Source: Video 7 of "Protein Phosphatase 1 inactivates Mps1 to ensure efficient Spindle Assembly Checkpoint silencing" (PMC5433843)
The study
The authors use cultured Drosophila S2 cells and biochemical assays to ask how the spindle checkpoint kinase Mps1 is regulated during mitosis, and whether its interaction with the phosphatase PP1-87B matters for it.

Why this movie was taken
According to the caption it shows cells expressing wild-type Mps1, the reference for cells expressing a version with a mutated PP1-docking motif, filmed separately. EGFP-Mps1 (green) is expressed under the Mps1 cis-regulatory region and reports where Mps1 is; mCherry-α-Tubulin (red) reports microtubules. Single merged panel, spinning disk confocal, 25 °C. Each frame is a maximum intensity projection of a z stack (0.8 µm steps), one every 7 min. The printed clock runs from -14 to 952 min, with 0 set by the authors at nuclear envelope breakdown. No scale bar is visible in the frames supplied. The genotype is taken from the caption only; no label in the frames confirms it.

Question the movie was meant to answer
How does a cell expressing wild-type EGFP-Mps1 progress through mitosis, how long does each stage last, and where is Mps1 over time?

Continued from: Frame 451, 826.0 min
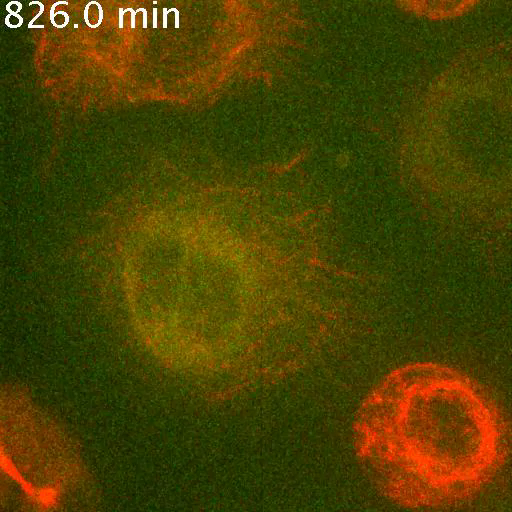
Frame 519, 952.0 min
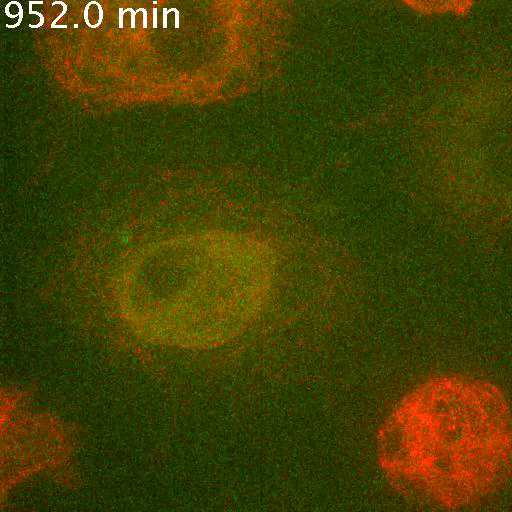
The binucleate cell ends the movie without re-entering mitosis, about 14 h after anaphase, but its nuclear region has become asymmetric. The two zones blur by 889 min. From 903 min one dark oval reappears, sharpest at 931 min, while the rest of the shared perinuclear outline fills with EGFP-Mps1 and tubulin signal. Overlying cytoplasm probably hides the second nucleus, although a leaky envelope is possible; the oval could even be a vacuole. With no centrosomal foci, spindle or kinetochore spots, this does not look like mitotic entry. Outer microtubules, still long at 868 min, become sparse, and a small EGFP cluster returns at the flank from 896 min.

The lower-left neighbour never rounds up again, so mitotic exit is well supported. Its thick bundle persists, thinning from about 910 min with part still visible at 945 min, while tubulin arrays gather along its ragged edges. A bundle lasting this long is more likely a stable interphase or intercellular bundle than an anaphase spindle; whether the cell divided is out of view.

The right-hand neighbour's nuclear cage loosens but can still be traced at 945 min, then blurs into mesh at 952 min, without a spindle. The upper neighbour withdraws its projecting fibres and keeps a dark nucleus.

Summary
Mps1 helps start a checkpoint signal at kinetochores lacking stable microtubule attachment; from other work, this restrains the APC/C until attachments mature. At -14 min the central S2 cell was in prophase, with two separated centrosomes, a closed nucleus and mainly cytoplasmic EGFP-Mps1. Tubulin entered the nucleus by -7 min, before Mps1 did. By 0 min Mps1 marked kinetochore-like spots between the two poles. The spots were at the equator by 14-21 min, faded from 56 min and were undetectable at 98 min. The spindle began elongating between 98 and 105 min, the inferred anaphase, and nuclear envelopes reformed by 119-126 min.

The cell apparently did not divide. Its poles fell back together from 112 min, and two nuclei met by about 154 min in what looks like one cytoplasm (231 min). Their microtubule organisers clustered, fluctuated and were no longer distinct by 266 min. A sparse, dispersed interphase network then kept remodelling until 952 min, without a new spindle or kinetochore signal. By then only one dark oval was clear, so the second nucleus's state is uncertain.

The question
Largely answered for one cell. Prometaphase lasted about 14-21 min, and alignment was followed by about 77-91 min before inferred anaphase (98-105 min). Envelope breakdown to anaphase therefore took about 100 min, and nuclei reappeared by 119-126 min. Mps1 was mainly cytoplasmic before breakdown (-14 min), at kinetochores from 0 min, lost there by 98 min, and cytoplasmic afterwards (231, 476 min). Low nuclear Mps1 cannot be excluded.

Chromosomes are unlabelled, so stage boundaries are inferred. This mitosis is slow beside the 30-40 min before anaphase reported in other S2 cells (PMC3080273), but the study's other wild-type movie is similar, with anaphase at about 106-110 min. In the separate movie of the PP1-docking mutant, Mps1 stays bright on aligned kinetochores past 105 min and anaphase comes at 170-175 min. That agrees with PP1 docking speeding release, but single cells cannot establish it. Binucleate cells also appear in the mutant movie, so the failed division is not special to wild-type Mps1.

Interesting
1. The cell became binucleate as its poles recoiled and a one-sided notch, seen from 119 min, relaxed by 161 min. I am fairly confident of the outcome but not the cause: prolonged flattening interferes with cytokinesis and laser light damages S2 cells (PMC3080273), and reporter expression could contribute. Counting binucleation with membrane and myosin markers, with and without EGFP-Mps1 and at lower light doses, would separate these.

2. The organisers clustered, split and flared before dispersing by 266 min. Dispersal is clear; its mechanism is a guess, perhaps motor-driven clustering followed by loss of pericentriolar material. Centriole and Centrosomin markers, dynein or Ncd depletion, and microtubule regrowth after cold would test it.

3. A neighbour showed paired foci from 525-532 min, at least three at 553 min, and a spindle-like body from 560 min (shown at 679 min) to about 770 min, twice as long as the central cell took to reach anaphase. It lost its rounded shape by 791 min. Prolonged mitosis is likely; checkpoint arrest, perhaps from extra poles, is only possible, since the cell is cut off and shows no Mps1 spots. Chromosome, centriole and Mad2 markers, plus Mad2 depletion, would show whether checkpoint signalling holds such cells.

